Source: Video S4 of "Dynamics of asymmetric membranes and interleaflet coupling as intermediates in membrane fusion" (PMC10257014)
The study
The authors mix two populations of synthetic giant unilamellar vesicles (GUVs; no cells), one with a liquid-disordered membrane (DOPC) and one with a liquid-ordered membrane (DPPC:cholesterol 7:3), add 30 nm silica nanoparticles intended to mediate membrane fusion, and film how the vesicles and their lipids behave.

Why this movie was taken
It is one of a set of real-time confocal recordings of single vesicle pairs, at room temperature with 25 µg/mL nanoparticles. Red is Rh-DOPE, which prefers liquid-disordered membrane and initially labels the DOPC vesicle; cyan is naphthopyrene, which prefers liquid-ordered membrane and initially labels the DPPC:cholesterol vesicle. Each dye's intensity serves as a guide to which membrane regions, and possibly which leaflets, contain it. Single merged two-colour panel. The printed clock runs from 0 to about 101 s over 123 frames, about 0.8 s apart. Scale bar 10 µm.

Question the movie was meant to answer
How are the two dyes distributed along the two membranes and at the region where the vesicles touch, and do this distribution, the vesicle shapes or the contact change over time?

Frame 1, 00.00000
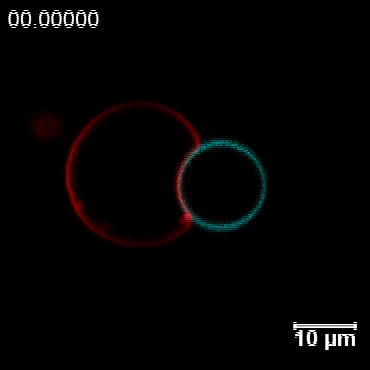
The system is a pair of cell-free giant vesicles, each a lipid bilayer around a water-filled lumen. The larger DOPC vesicle, about 22 µm across, has a fluid, disordered and easily bent membrane; the smaller DPPC:cholesterol vesicle, about 13 µm, is ordered, more tightly packed and stiffer. Bilayers normally resist merging because of hydration repulsion and the cost of bending lipids into a stalk. The unlabelled silica nanoparticles are meant to bridge the membranes and lower that barrier. The movie asks whether the vesicles only adhere, share outer leaflets (hemifusion) or fuse fully, with each dye reporting where its membrane's lipids go.

The vesicles are already joined over a broad patch, about a third of the ordered outline. The DOPC membrane is pushed inward and follows the round ordered vesicle, as expected if the softer or slacker membrane yields to adhesion. Along the patch Rh-DOPE lies on the DOPC-lumen side of naphthopyrene, partly overlapping it; beyond it, each dye stays on its own vesicle. Naphthopyrene in the patch is as bright as directly across the ordered vesicle, at the same membrane orientation, so no labelled leaflet is missing there. Two adhering bilayers therefore fit better than a hemifused diaphragm, and full fusion has not occurred. Rh-DOPE concentrates in a spot at one contact edge, probably folded membrane or a trapped small vesicle. Naphthopyrene rises and falls twice around its ring, as polarised excitation would make it, so only points at the same orientation should be compared.

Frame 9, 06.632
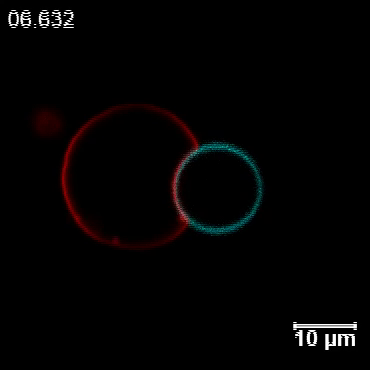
The pair holds a stable adhered state over these 6.6 s. Both vesicles keep their size and drift together by under 1 µm, so they are firmly joined. The contact patch neither widens nor peels back, which suggests adhesion had already reached a balance with membrane tension and bending.

Rh-DOPE still stops where the ordered membrane leaves the patch, and naphthopyrene does not spread into the free DOPC membrane. Lipids in fluid DOPC typically diffuse several micrometres in this time, so freely mixing leaflets should have begun to share dye. That favours adhesion without a lipid connection, but each dye also prefers its own phase, so hemifusion with lipid sorting could look the same.

The Rh-DOPE-rich spot at the contact edge shrinks and fades without visibly enriching the nearby membrane. It has probably moved partly out of the optical section, though a fold flattening is possible. Smaller Rh-DOPE spots appear at different places along the DOPC membrane, probably membrane bits tethered to a fluid surface.

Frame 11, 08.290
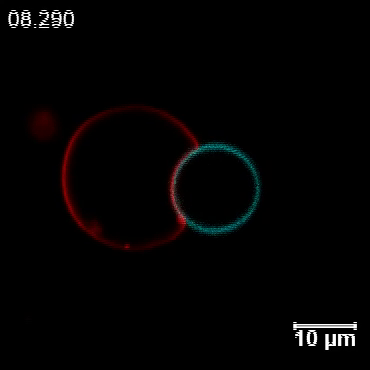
The DOPC membrane is behaving as a slack, fluctuating sheet. Its free wall flattens slightly on one side of the contact and bends more sharply into the patch on the other, by no more than about 0.3 µm, while the ordered vesicle stays round and shifts about 0.2 µm toward the DOPC lumen, carrying the patch with it. A tense bilayer would stay a smooth arc, so the DOPC vesicle probably has some spare area that thermal bending or adhesion can deform. One such small change over 1.7 s could still be a passing undulation, or a slight tilt of the pair through the optical section.

The Rh-DOPE-rich spot at the contact edge brightens again, which favours movement through focus over permanent flattening of a fold. Another spot on the lumen side of the DOPC wall slides about 2 µm along it, as expected for something loosely held on a fluid membrane, and a second comes into view nearby.

Neither dye has crossed onto the other vesicle's free membrane, so there is still no sign of lipid mixing.

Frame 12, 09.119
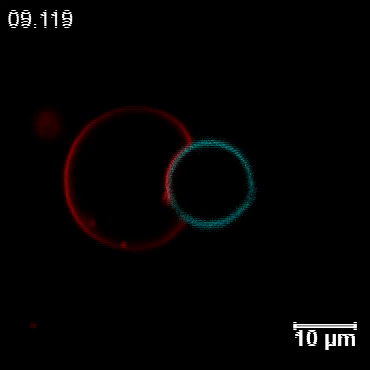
The contact has abruptly reorganised at one edge, the first sign that the bilayers have connected there. The Rh-DOPE-rich spot, until now at that edge, moves 2.5–3 µm along the ordered vesicle in 0.8 s. It leaves a stretch of about 3 µm carrying only faint naphthopyrene. No Rh-DOPE layer bridges the spot and the free DOPC wall, so simple peeling is unlikely.

Probably the DOPC bilayer opened at the rim and its edge is retracting, gathering lipid at the spot. The free wall must stay sealed to the ordered membrane, since both vesicles keep a closed outline. That would leave a single partition: either an expanding hemifusion diaphragm from which Rh-DOPE is excluded, or the ordered bilayer alone. Naphthopyrene in the stretch has dropped to roughly half of its level directly across the vesicle, where the orientation is the same. Polarised excitation cannot explain that, so loss of one labelled leaflet is a reasonable reading.

The ordered vesicle jerks about 1 µm toward the DOPC lumen. Its outline shrinks by a few per cent and bulges briefly on the far side, probably because it moves during the scan and partly out of the optical section, though a real loss of membrane area cannot be excluded. My earlier reading of the spot as merely drifting through focus now looks doubtful; it may have marked the opening site. Neither dye visibly spreads onto the other's free membrane.

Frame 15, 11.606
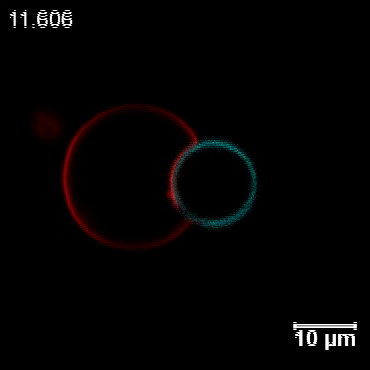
The first lipid exchange is now visible: Rh-DOPE enters the ordered vesicle's free membrane beside the opened edge. A zone about 1.8 µm long carries Rh-DOPE, and naphthopyrene there falls to somewhat under half of its level directly across the vesicle. Gain of one dye and loss of the other in the same place points to a joined outer leaflet, as in hemifusion, because a DOPC strip merely lying on the ordered membrane would leave naphthopyrene unchanged.

The opened part of the contact itself has stalled. The stretch without a visible Rh-DOPE layer reaches about 3 µm just after opening and then closes slightly to 2–2.5 µm, so the fast retraction was brief. The edge may be a three-way junction where membrane tensions balance, or nanoparticles may pin the remaining bilayers. The Rh-DOPE-rich spot at that edge stretches into a lumpy band about 2 µm long on the DOPC-lumen side, probably gathered membrane relaxing along the edge.

The ordered vesicle backs out of the DOPC lumen by about 0.5 µm, reversing part of its inward step. Its outline is now about 5% smaller in radius than before the opening, which a shift of about 2 µm out of the optical section would explain, though real area loss remains possible. Both lumens remain closed.

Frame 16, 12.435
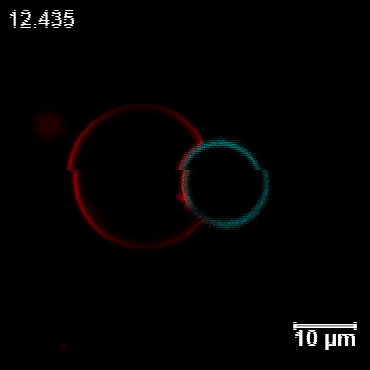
The vesicles stay locked together as one mechanical unit while lipid exchange at the opened edge continues. The sharp step across both membranes is a mid-scan displacement, not a break: both rings shift about 1 µm the same way at the same scan line, too abruptly for passive drift of bodies this large in water. On either side of the step, the DOPC and ordered membranes keep their curvature and relative positions, so this shift says nothing about adhesion, tension or fusion.

The stretch without a visible Rh-DOPE layer is still about 2 µm, which supports the arrested edge described before. The gathered Rh-DOPE-rich membrane stays beside it, with a small knob protruding slightly more clearly into the DOPC lumen. That could be a bud or fold held by the retracted edge, but the difference is small enough to come from a change in optical section.

Beyond the junction, Rh-DOPE now covers about 2 µm of the ordered free membrane, with naphthopyrene reduced over the same length. The advance in this one frame is only a few tenths of a micrometre, but it continues in the direction expected of a shared outer leaflet. Naphthopyrene has not visibly entered the free DOPC wall.

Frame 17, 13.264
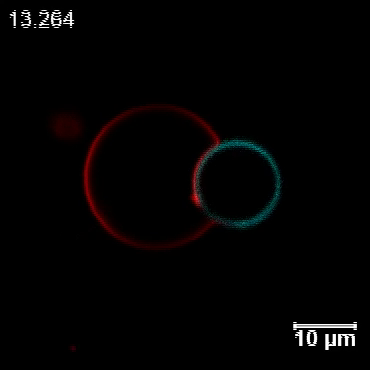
Rh-DOPE is spreading farther onto the ordered vesicle while the gathered DOPC membrane at the opened edge becomes more compact. The dye front on the ordered free membrane advances to about 3 µm from the junction, roughly 1 µm in 0.8 s, and the region of reduced naphthopyrene grows with it. That speed suits lipid moving through a connected leaflet and strengthens the case for hemifusion at this edge.

The lumpy Rh-DOPE-rich band draws into a brighter, smoother spot against the ordered vesicle, and the knob seen 0.8 s earlier no longer stands out. This weakens my suggestion of a bud. A fold or rim of fluid membrane that keeps rearranging fits better, though a small change in optical section could also reshape it. The stretch without visible Rh-DOPE is 2–2.5 µm, not measurably different from before.

The vesicles travel another 2 µm or so together, and an unattached body nearby moves the same way, so flow or stage motion carries them, not a membrane force. Both outlines stay closed and the partition between them is continuous, so full fusion is still excluded.

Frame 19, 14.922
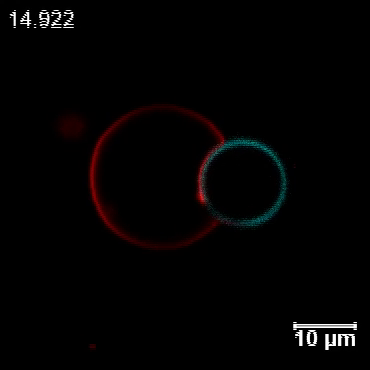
The partly opened contact is holding while Rh-DOPE keeps entering the ordered vesicle's free membrane. The stretch without a clear Rh-DOPE layer is still about 2.5 µm over 1.7 s, so the edge hardly moves. The Rh-DOPE-rich spot protrudes less and lies flatter along the ordered vesicle, probably a fold or rim settling against it.

Beyond the opened edge, Rh-DOPE now reaches about 4 µm along the ordered free membrane, up from 3 µm. Naphthopyrene in the same zone is below 40% of its level directly across the vesicle. A tilted membrane or a thin adhering DOPC strip could add Rh-DOPE but would not remove naphthopyrene. The paired change therefore favours a shared outer leaflet, with DOPC lipids replacing ordered lipids on the outside while the inner leaflet keeps some naphthopyrene.

The displaced naphthopyrene is not visible in the free DOPC wall; it may be too diluted over that large area, or collect outside this section. The pair stands about 0.8 µm farther apart than just after the opening, so most of the earlier inward jerk has been undone. The lumens remain separate.

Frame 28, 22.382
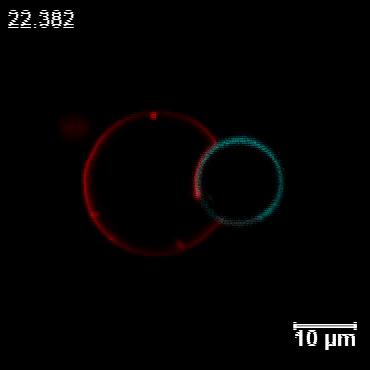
The opened contact is now widening slowly, while Rh-DOPE spreads farther along the ordered vesicle. The stretch with no clear Rh-DOPE layer grows from about 2.6 to 4.2 µm over 7.5 s, roughly 0.2 µm/s, against about 3 µm in under a second at first opening. About half of that growth is the DOPC layer drawing back and half is the opened junction moving outward along the ordered vesicle. My earlier reading of a stalled, pinned edge therefore needs correcting: it creeps, probably because a small residual tension pulls against adhesion or nanoparticle bridges. In other systems membrane tension favours expansion of a hemifusion diaphragm (PMC7615193). The gathered DOPC membrane flattens into a tapered end of the remaining layer.

Rh-DOPE beyond the junction now reaches about 6 µm and its advance is slowing. Over the same length naphthopyrene has fallen to about a third of its level directly across the vesicle. Rh-DOPE there is about half as bright as in the DOPC wall at the same orientation, and it lies on the naphthopyrene line instead of beside it as in the doubled contact. One DOPC-derived outer leaflet would look like this. Naphthopyrene does not visibly enter the free DOPC membrane, and both lumens remain separate.

Rh-DOPE-rich spots appear along the lumen side of the DOPC wall: inward buds taking up spare area, or trapped small vesicles drifting into focus.

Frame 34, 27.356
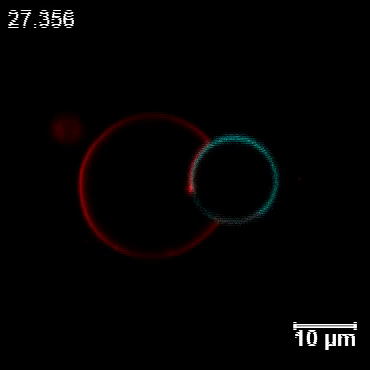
The disordered DOPC layer keeps retracting from the contact, so the opened partition is still growing. The stretch without clear Rh-DOPE widens from roughly 4.2 to 5.3 µm over 5 s. This continues the slow creep of about 0.2 µm/s, with no second burst, while the remaining Rh-DOPE layer shortens slightly. Its tip is now a compact Rh-DOPE-rich knob, as if some retracting lipid gathers at the edge. Adhesion or nanoparticle bridges probably resist a weak tension there. The steady vesicle sizes and separate lumens show that the partition still seals.

Rh-DOPE persists on about 6.5 µm of ordered free membrane beside the opened edge, but not beyond the opposite junction. Naphthopyrene is reduced to about a third over the same zone and recovers where Rh-DOPE ends. That shared, one-sided boundary supports a local leaflet connection, as in hemifusion. The front has almost stopped, which free diffusion alone would not explain; a disordered outer-leaflet patch that stays separate from the ordered membrane around it would have such an edge.

The Rh-DOPE spots on the DOPC wall shift and then disappear from this section without any change in vesicle size. This fits mobile, tethered membrane leaving focus and weakens my suggestion that they were newly formed buds.

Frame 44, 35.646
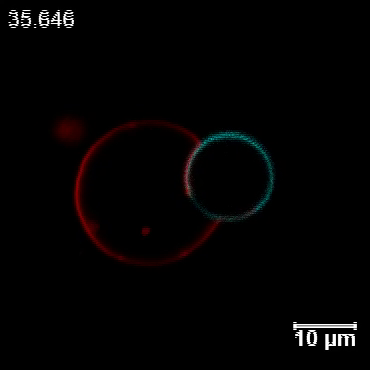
The slow retraction of the disordered DOPC layer has paused, apart from one transient disturbance at the opened junction. The stretch without clear Rh-DOPE is near 5.5 µm and the remaining layer near 9.3 µm both before and after these 8 s, where the earlier creep would have added more than 1 µm to the stretch. Adhesion or nanoparticle bridges may again balance the weak pull at the edge.

At about 30 s a diffuse Rh-DOPE-rich mass shows outside the ordered membrane beside the opened junction. In the next frame the DOPC wall straightens there and the junction stands about 1.4 µm farther along the ordered vesicle, covering part of the Rh-DOPE zone; within 3 s it slides back. A fold of DOPC wall, or a small DOPC vesicle, probably passed through the section and briefly pulled the wall outward; a short tilt of the pair could contribute. The recovery shows that the junction can move along the ordered membrane without losing its seal.

Across the whole interval the ordered vesicle and both contact edges turn about 7–8° together around the DOPC vesicle. The Rh-DOPE-rich knob becomes a small bulge into the DOPC lumen, then fades into the layer.

The Rh-DOPE zone, with naphthopyrene still about a third, ends near 6 µm as before, so the exchanged leaflet is not spreading. One Rh-DOPE-rich body now appears well inside the DOPC lumen, so not all such bodies lie against the wall as I suggested; it is probably an enclosed vesicle or one on a long tether.

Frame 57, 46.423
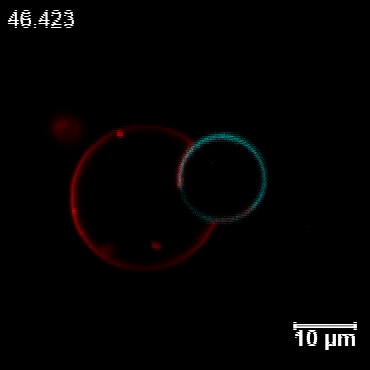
The slow retraction of the disordered DOPC layer has resumed, so the balance I inferred at the edge was only temporary. The stretch without clear Rh-DOPE widens from about 5.5 to 7.5 µm over 10.8 s, while the remaining layer shortens from roughly 9.3 to 7.7 µm. Most of the growth therefore comes from the layer drawing back, and only about 0.5 µm from the opened junction moving outward. Probably a weak tension or line tension pulls the layer off while adhesion or nanoparticle bridges give way in turn.

The layer now ends cleanly, without a growing knob, so its lipid probably flows into the free DOPC wall. The DOPC ring grows by only about 0.1 µm in radius, too little to follow the transferred area.

Rh-DOPE on the ordered free membrane still reaches about 6.5 µm, with naphthopyrene at about a third throughout and both changes ending together. The boundary stays put while the zone's Rh-DOPE rises somewhat, which suits a disordered outer-leaflet patch that does not mix with the ordered membrane around it. The lumens remain separate.

The Rh-DOPE-rich body in the DOPC lumen disappears and returns elsewhere, which favours a loose enclosed vesicle moving through focus.

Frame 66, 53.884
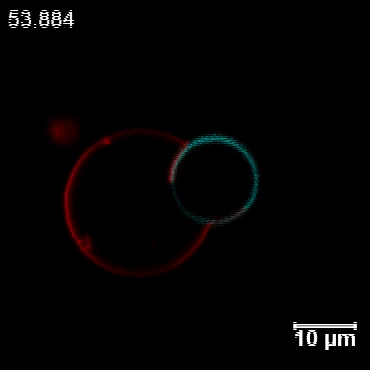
The disordered DOPC layer is still creeping off the contact, so the opened partition keeps growing at the expense of the double-layered part. The stretch without clear Rh-DOPE widens from about 7.5 to 9 µm while the remaining layer shortens from roughly 7.7 to 6.9 µm. That is still about 0.1–0.2 µm/s, without a burst, and both lumens stay sealed.

The partition carries only about a fifth of the naphthopyrene of the ordered membrane directly across the vesicle, which lies at the same angle. Polarised excitation should affect both equally, so it does not explain the dimness. A complete ordered bilayer does not fit, but losing one of two labelled leaflets should leave about half, if brightness follows dye amount. The partition is probably depleted of naphthopyrene in its remaining leaflet too. In bilayers pressed together on supports, ordered domains are also depleted from a hemifusing contact, but disordered ones gather there (PMC4455132); here Rh-DOPE is missing as well, so sorting or exclusion of that dye is still needed.

Rh-DOPE on the ordered free membrane has not advanced beyond about 6 µm. One Rh-DOPE-rich body on the DOPC wall appears as a small loop, probably a tethered vesicle or infolding.

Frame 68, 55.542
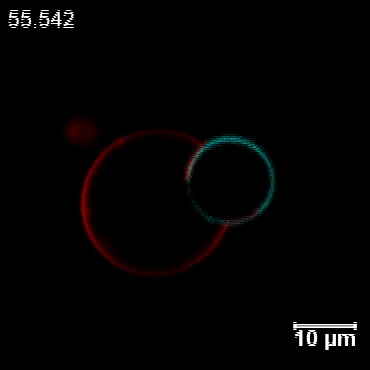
The contact did not measurably reorganise in these 1.7 s. The remaining DOPC layer is 6.5–7 µm long and the partition without clear Rh-DOPE about 9–9.5 µm; creep at the earlier rate would add only about 0.2–0.3 µm, too little to resolve here. The pair travels about 2.6 µm without changing shape, and a nearby unattached body moves with it, so flow or stage motion is carrying them.

Naphthopyrene drops sharply where the DOPC layer ends, rather than fading gradually around the ring as polarised excitation would make it. Rh-DOPE bleed-through does not create this step: before the opening the doubled contact, with strong Rh-DOPE, was no brighter in naphthopyrene than the opposite side. The partition therefore differs in composition from the ordered membrane still under the layer, as a hemifusion diaphragm would.

Rh-DOPE on the ordered free membrane still reaches about 6 µm, with naphthopyrene at about a third there. The loop on the DOPC wall shrinks to a lump and then disappears, probably as tethered membrane swings out of focus, since the wall beside it neither bulges nor visibly brightens.

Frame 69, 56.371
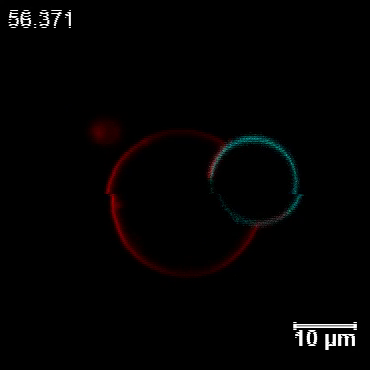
The contact shows no measurable reorganisation over these 0.8 s, and the two vesicles remain one joined unit. The remaining DOPC layer is still about 6 µm long and ends sharply at the dim-naphthopyrene partition. That partition has no clear Rh-DOPE and stays continuous on either side of the offset, so the lumens are still sealed from each other. Rh-DOPE on the ordered free membrane also has not advanced.

The offset across both rings is another mid-scan displacement of about 1 µm, not a membrane break. The pair and the nearby unattached body shift by almost the same 3.7 µm before it. Such an abrupt, shared jump favours stage motion over flow, so my earlier remark that the joint bears this travel intact says little about its strength.

A small Rh-DOPE-rich lump shows more clearly on the lumen side of the DOPC wall, while another fades elsewhere, probably tethered membrane moving through focus.

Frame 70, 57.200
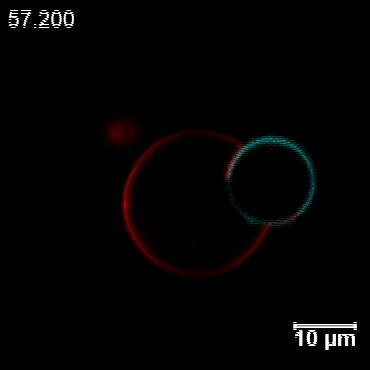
The joined vesicles keep their partly opened contact, with no measurable retraction over these 0.8 s. The remaining DOPC layer is still about 6 µm long and ends abruptly, and Rh-DOPE on the ordered free membrane still reaches about 6 µm. Both rings are smooth again, which confirms that the earlier offset was a scan-time displacement and that the partition stayed sealed. The pair and the unattached body again shift together by about 2.5 µm, as stage motion or shared flow would cause.

Within the partition, naphthopyrene is faintest beside the DOPC edge and gets brighter toward the opposite junction. Compared with the membrane directly across the vesicle, most of the partition holds an even fifth, so polarised excitation does account for part of this gradient. Close to the opened junction the fraction rises to a third or more, so some naphthopyrene really does gather there. The partition is thus not fully uniform; a small ordered remnant held at the junction would explain this.

The lump on the DOPC wall flattens to a small Rh-DOPE-rich spot, and a very faint body appears inside the lumen, probably loose or tethered membrane moving through focus.

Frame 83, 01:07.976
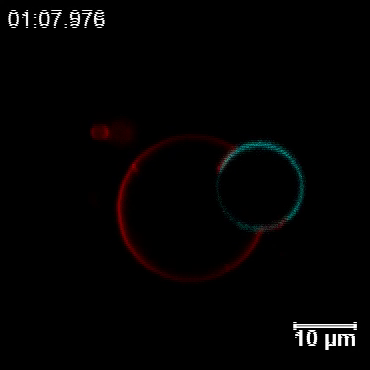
The disordered DOPC layer is still peeling off the contact, and the partition it uncovers keeps growing. The remaining layer shortens from about 6 to 4.7 µm over 10.8 s, while the stretch without clear Rh-DOPE lengthens by roughly 2.5 µm. The vesicle centres also come about 0.8 µm closer, so the opened junction is moving outward along the ordered vesicle. The loss is gradual and burst-free, probably a weak pull against adhesion or nanoparticle bridges. The lumens remain sealed.

The drop in naphthopyrene has moved with the DOPC edge, so newly uncovered membrane is already dim, at about a fifth of the level directly across. Polarised excitation depends on membrane orientation and should not follow the edge. Conversion of the doubled contact into a different, probably hemifused, partition therefore gains support.

The Rh-DOPE zone on the ordered free membrane shortens from nearly 6 to 4.6 µm. Its far end draws back only slightly; most of the loss is the junction advancing over it. Rh-DOPE in the zone gets brighter and a small Rh-DOPE-rich lump forms at the far end, while naphthopyrene there stays below a third. An outer-leaflet patch being gathered up fits this, perhaps pulled in by line tension at its border; a strip of DOPC membrane lying on top would not keep naphthopyrene low.

A Rh-DOPE-rich lump slides about 2 µm along the DOPC wall in 1.7 s, as loosely tethered membrane would.

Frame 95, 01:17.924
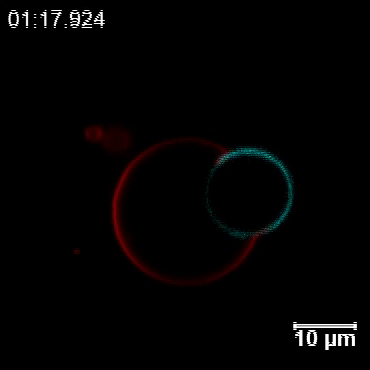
The disordered DOPC layer keeps peeling away while the ordered vesicle sinks deeper into the DOPC lumen. The layer shortens from about 4.7 to 2.8 µm over 10 s, still near 0.2 µm/s, and the vesicle centres move gradually about 1.1 µm closer without either ring visibly changing size. The outer junctions therefore move outward along the ordered vesicle, enlarging the contact. Tension in the free DOPC wall, or the lower energy of a shared partition, may be drawing the ordered vesicle in; the lumens remain separate.

Newly uncovered membrane again holds only about a fifth of the naphthopyrene seen directly across, which supports a partition that differs from the doubled contact, though not leaflet loss specifically.

Beside the opened junction, the Rh-DOPE zone on the ordered free membrane shrinks from about 4.6 to 2.6 µm. Its far end retreats by roughly 1 µm and the junction advances by nearly as much. Naphthopyrene recovers as the zone's border passes, so ordered lipid refills the outer leaflet there. A disordered outer-leaflet patch draining back toward the DOPC membrane fits this better than an adhering strip, since removing a strip would not restore naphthopyrene. Spreading by diffusion has clearly given way to withdrawal, probably driven by line tension at the patch border.

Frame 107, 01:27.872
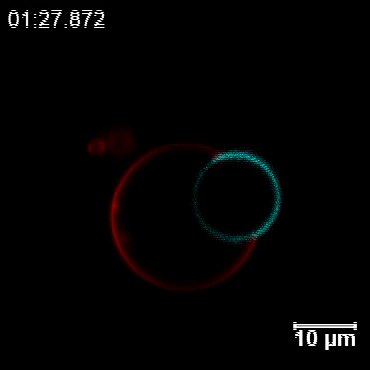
The contact is becoming a single partition bounded by two simple junctions. The last DOPC layer shortens from about 2.8 to 1.8 µm, still a slow creep, and the Rh-DOPE zone beside the opened junction vanishes as the junction advances over its last 2–3 µm. Naphthopyrene then rises right at that junction, so the exchanged outer-leaflet patch has been cleared from the ordered free membrane.

The ordered vesicle sinks steadily deeper and slightly faster than before. The centres come about 1.5 µm closer without visible size change, so roughly half its outline now lies inside the DOPC contour. Tension in the DOPC wall probably draws the junctions outward over it, while the lumens stay separate.

Naphthopyrene becomes about 40% brighter between 80 and 84 s around the free ordered ring and in the partition alike, so this is most likely an imaging change, not lipid redistribution. Relative to the free ordered membrane, the partition stays at about a fifth, and the step at both junctions follows their advance as orientation alone would not. One labelled leaflet, as in hemifusion, would explain part of this. However, the displaced naphthopyrene is not visible in the DOPC wall, and the partition lacks clear Rh-DOPE, so its make-up remains uncertain.

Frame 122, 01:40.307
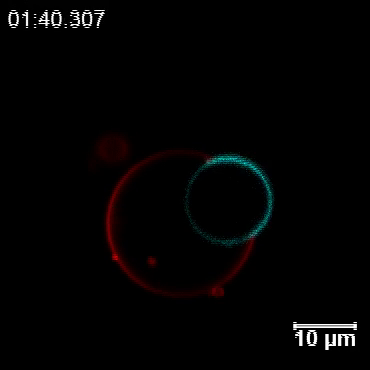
The pair is settling into a compact shared-wall state, with the ordered vesicle still sinking into the DOPC lumen, but more slowly. The centres come only about 0.3–0.4 µm closer in 12.4 s, against 1.5 µm in the previous 10 s. The junction far from the last DOPC layer climbs roughly 1 µm along the ordered vesicle, while the other barely moves, so slightly more than half the ordered outline now forms the partition. The slowing suggests that tensions at the junctions are nearing balance. The ordered ring stays round without a clear kink, so the DOPC wall probably pulls weakly on a stiffer or tenser membrane.

The last DOPC layer is now only a small Rh-DOPE-rich spot at its junction. Naphthopyrene still rises at both junctions and stays at about a fifth between them. Neither dye visibly spreads over the other's free membrane, and the lumens remain separate. The earlier exchange of outer-leaflet lipids makes a hemifused partition likely, but its composition is unproven, and full fusion has not occurred.

A faint Rh-DOPE-rich body rests outside the ordered free membrane for several seconds around 90–95 s and leaves without staining it. Others appear in the DOPC lumen and on its wall, probably small vesicles moving through focus.

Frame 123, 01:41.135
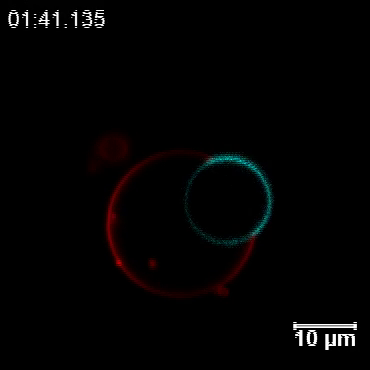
The vesicle pair holds its compact shared-wall state, with no measurable reorganisation over these 0.8 s. Both junctions stay in place on the ordered vesicle and neither ring changes size. This fits tensions near balance, although the slow sinking seen before would add too little to detect here. Naphthopyrene stays dim across the partition and bright beyond both junctions, the free DOPC wall carries only Rh-DOPE, and the lumens remain separate. The pair has therefore not fully fused by the end of the recording. A complete ordered bilayer should carry more naphthopyrene than the partition does, so a hemifusion diaphragm depleted of both dyes is more likely, though not shown.

The DOPC membrane remains fluid: two Rh-DOPE-rich bodies on its wall each slide about 1 µm in the same rotational sense while the junctions stay put. The whole pair is therefore not turning. Diffusion of loosely tethered vesicles would explain this, or a weak membrane flow. The body inside the lumen barely moves, and another appears faintly beside the wall, probably entering focus.

